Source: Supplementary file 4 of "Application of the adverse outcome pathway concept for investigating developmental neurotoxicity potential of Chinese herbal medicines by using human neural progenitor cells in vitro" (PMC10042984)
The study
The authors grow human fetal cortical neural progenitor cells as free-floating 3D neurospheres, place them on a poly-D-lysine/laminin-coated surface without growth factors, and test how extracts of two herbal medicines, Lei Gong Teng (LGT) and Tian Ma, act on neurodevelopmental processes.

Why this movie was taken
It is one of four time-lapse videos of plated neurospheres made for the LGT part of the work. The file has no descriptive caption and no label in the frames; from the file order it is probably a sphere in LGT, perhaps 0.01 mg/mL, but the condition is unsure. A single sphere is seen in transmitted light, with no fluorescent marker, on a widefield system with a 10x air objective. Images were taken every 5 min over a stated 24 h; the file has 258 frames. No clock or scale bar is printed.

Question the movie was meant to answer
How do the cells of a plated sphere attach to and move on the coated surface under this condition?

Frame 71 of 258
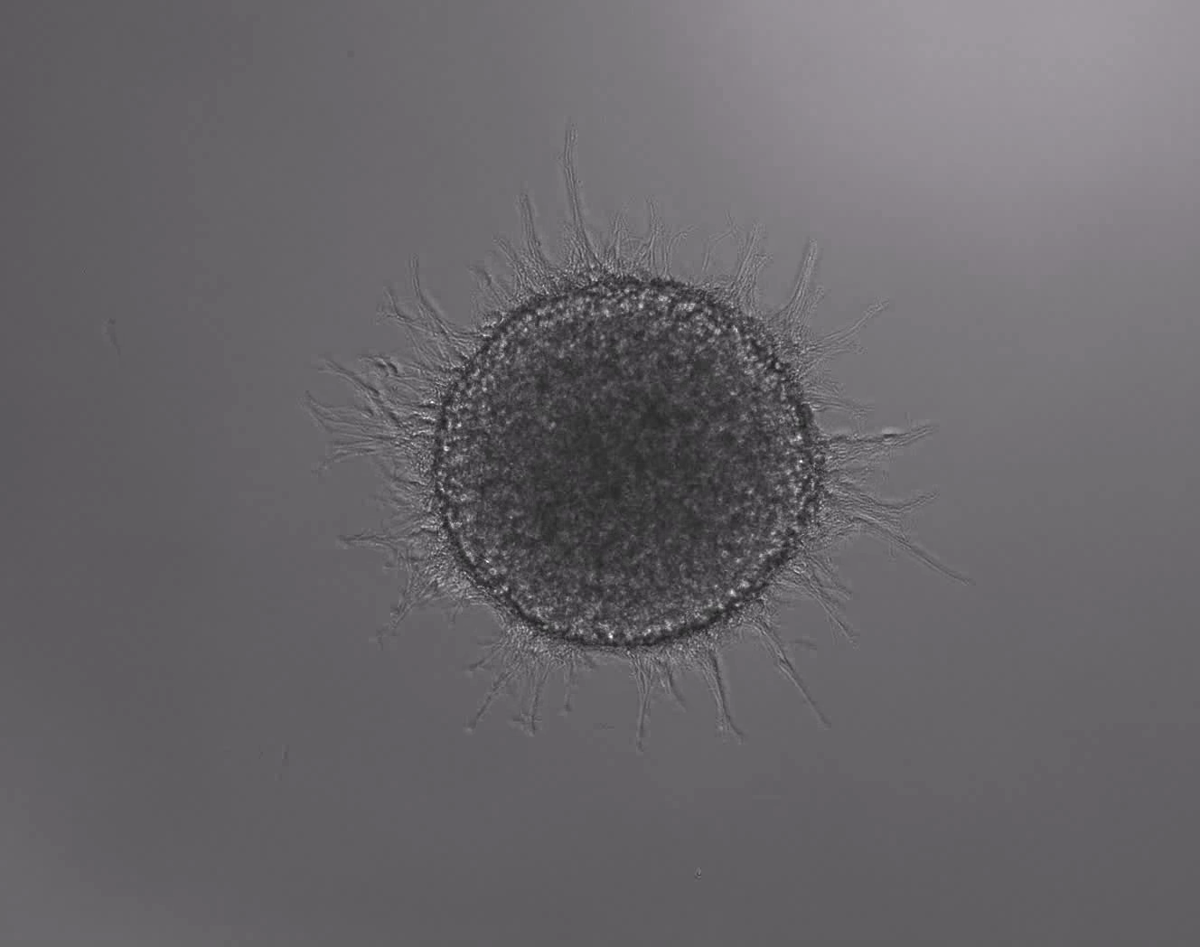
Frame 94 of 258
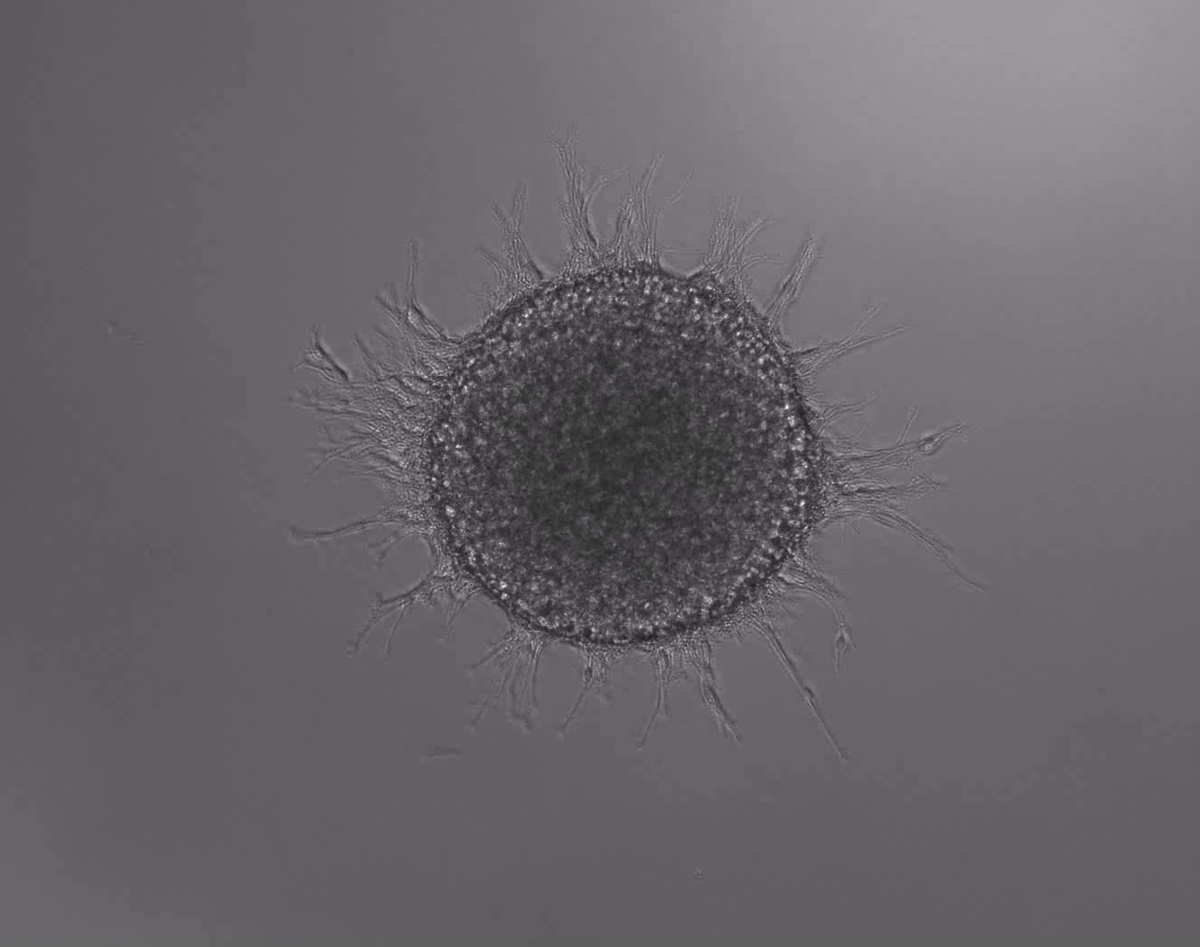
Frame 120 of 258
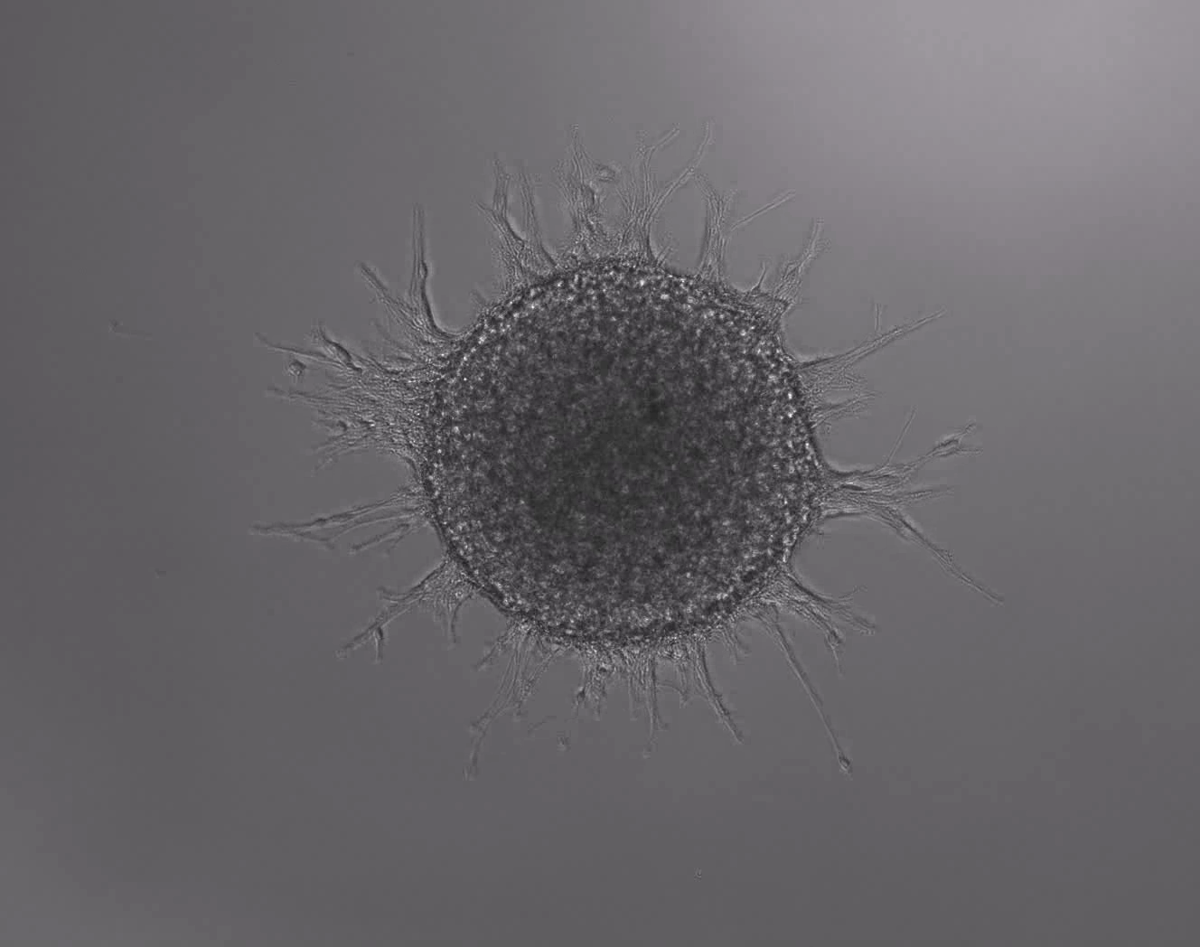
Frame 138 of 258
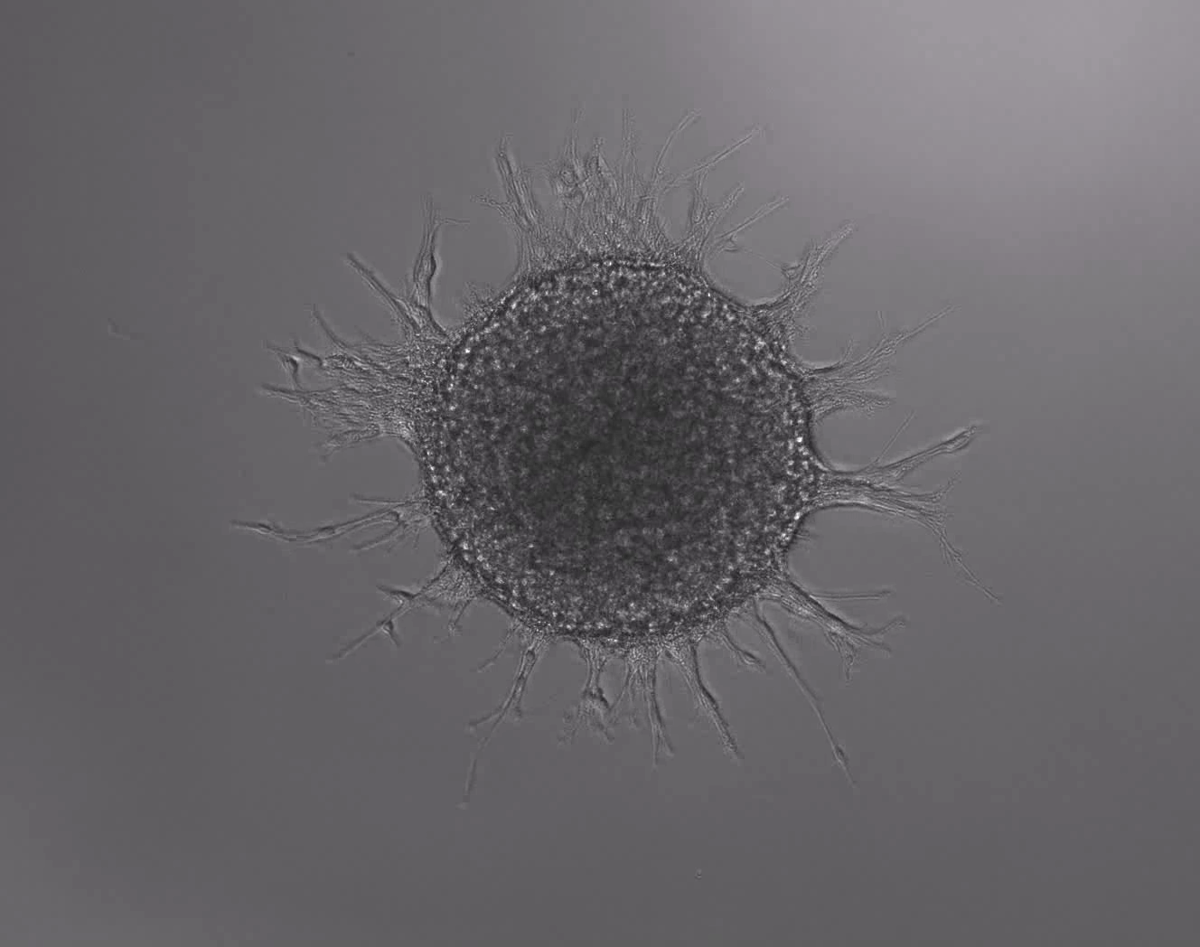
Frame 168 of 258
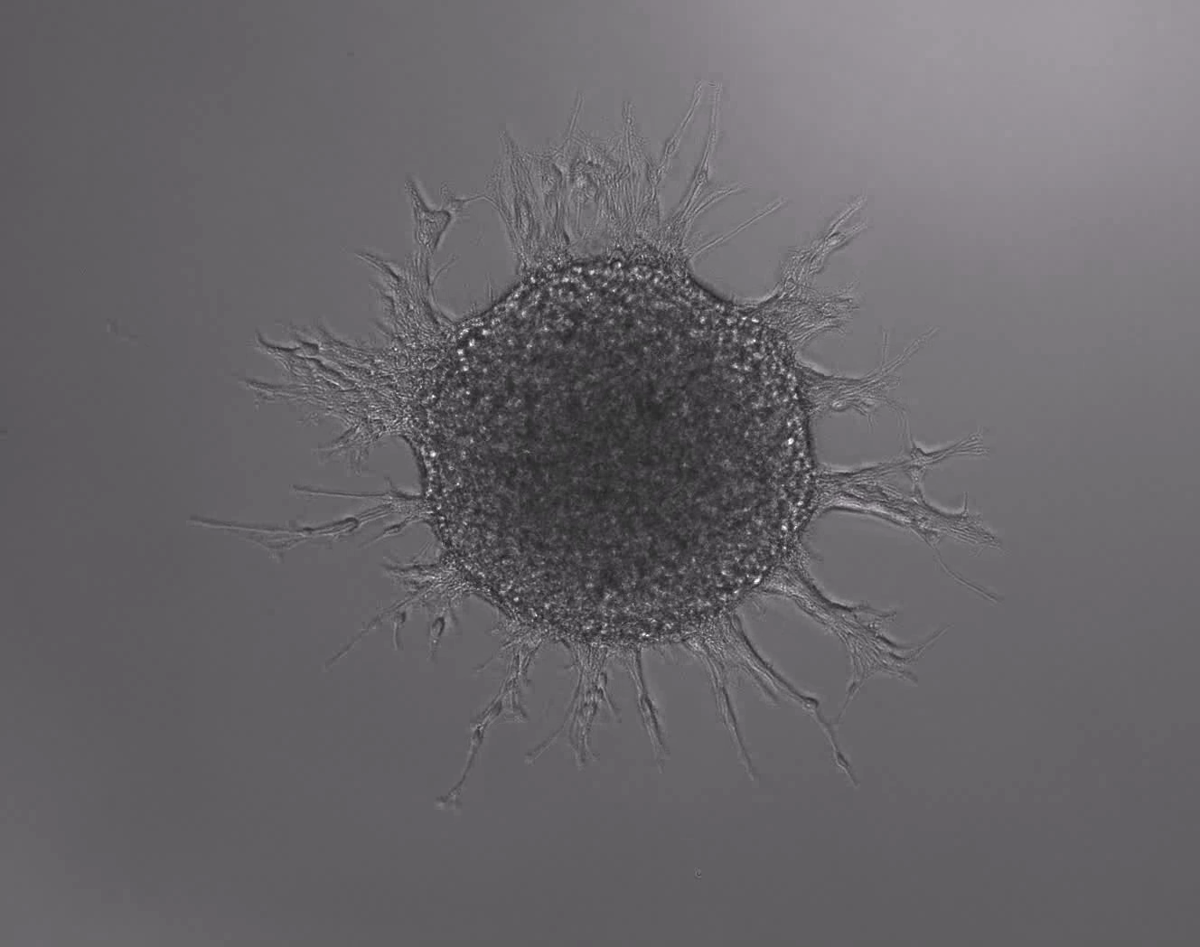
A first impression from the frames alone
An even fringe of processes coarsens into discrete bundles while the sphere border bows inward between their roots. Frames show a near-uniform radial fringe (to about frame 71) converging into separate tufts and thick bundles with bare gaps, while the round border becomes polygonal with inward-curving stretches. From established knowledge, contractile processes anchored at points can zip together and load the tissue between them. Inference: when cell-cell adhesion is strong relative to laminin grip, outgrowth may coarsen like a wetting layer that partly dewets, giving a distinct state between dispersal and detachment. The background predicts radial migration and does not describe this state. It could be a readable intermediate phenotype of weakened integrin adhesion, but the condition is unconfirmed.

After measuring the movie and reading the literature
Fringe gathers into bundles, border becomes slightly scalloped
In one ball of human brain progenitor cells, probably in a moderate dose of the herbal extract, the thin surrounding fringe opens into separate bundles with shallow arched border between some of them, and the gaps later mostly fill again.

What cannot be tested comes first: the movie has no label, there is one sphere per condition, and no force, inhibitor or adhesion measurement exists. Cause and dose are therefore inference.

A healthy neurosphere on laminin sends out a dense, even halo. Two of the three other movies do that, with the surrounding ring completely filled by frame 71. This sphere differs. At frames 33-65 its fringe near the rim is almost closed (about 95%). It then opens, to about 77% at frame 129, at every threshold tried. On the right flank one group of tufts at least 110 px wide becomes a single stem about 56 px wide. The neighbouring group instead widens, so sideways gathering holds for one of two groups measured, and the gaps are only partly explained by it.

The round border becomes flattened or slightly concave between some bundle roots. By measurement this is weak: at most 8-10 px on a radius near 200, back to about 5 px at the end, and over bare surface it recurs at one site in 7 of 16 sampled late frames; 26 of 48 traced bays lie over dense outgrowth and cannot be trusted. The border mostly lags behind advancing roots, with real retreat of several pixels.

Nothing dewets overall. Outgrowth area keeps rising, and by frame 257 coverage near the rim is back at 91%. The fringe was also already tufted at frame 71.

The mechanical idea has indirect support from file 5, probably the higher dose, with few anchors and a polygonal border. In two anchor losses viewed frame by frame the pulled-out corner rounds, the second time over about 50 min if frames are 5 min apart. That border was under load, though passive surface tension would do the same, and no bundle fails in this sphere. File 5 never formed a closed fringe, so the full sequence repeats in none of three movies.

The source paper already names the outcome 'gap and arborization', notes cells seeming to adhere to each other, and ties it to laminin-integrin adhesion by matrix pre-exposure and laminin rescue. Fig. 1D shows the bundles and Fig. 2B a scalloped border. Zipping by adhesion against tension is established for explant axons. What is left is the order of events in one sphere. The next step is gap coverage over time in replicate labelled spheres across the laminin series.

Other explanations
1. Ordinary variation of a slow or poorly attached untreated sphere (about 15%). For: n=1 per condition, no label. Against: 0 of 2 comparison spheres open gaps, and the pattern resembles Fig. 1D at 0.01 mg/mL LGT.
2. Axon-like zipping by mutual adhesion with no loss of substrate grip (about 12%). For: such zipping is known on permissive surfaces; cell types here cannot be told apart. Against: laminin rescue in the paper; anchor loss in file 5.
3. Patchy coating (about 4%). For: some gaps persist at one place (291-309 deg). Against: gaps occur all round and mostly refill.
4. Focus, contrast or tracing artefact (about 4%). For: 26 of 48 traced bays lie over dense outgrowth; the dark rim fades as the sphere flattens. Against: arches over bare surface are sharp by eye, and the gap measure does not rest on curvature, only on the traced rim as its start.

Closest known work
Nearest opened: PMC10042984 (source): same phenotype and adhesion explanation, stills of bundles and of one scalloped border. Left as new: only the order of events in one sphere (closed fringe, opening, one converging group, partial refilling) and shallow intermittent arches.
PMC5478281 (opened, passages): axons from mouse olfactory explants zip by their shafts and the network coarsens through competition of axon-axon adhesion and tension; an FBS-induced pull often collapsed the network onto the explant. Same: zipping, coarsening, anchor loss. Differs: axons, no laminin weakening, no border shape reported in the passages read.
Not opened (abstract openings only): PMC4699001, same zipping system on laminin; PMC4309897, contractile edge over non-adhesive gaps; PMC12442610, active wetting of tumour spheroids. Barenys et al. 2017a is known only through the source paper; searches 18, 25 and 34 did not return it.

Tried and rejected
Otsu mask failed; texture mask missed the border and was kept only for outgrowth area (in file 5 it leaks into background and was not used). Radial trace works in the main movie except over dense outgrowth, roughly in file 5, and not in files 2 and 3, where hull depths up to 23 px are tracing errors and are not used as border shape. A long run gave no output. 'Border bows inward' as the main account was rejected: mostly lag plus a few px of retreat. Dewetting rejected: area rises. Border depth as a steadily rising signal rejected: 8.2 px at 161, 4.3 at 177, 10.4 at 241, 5.2 at 257. General lateral merging rejected: 1 of 2 groups measured widened.

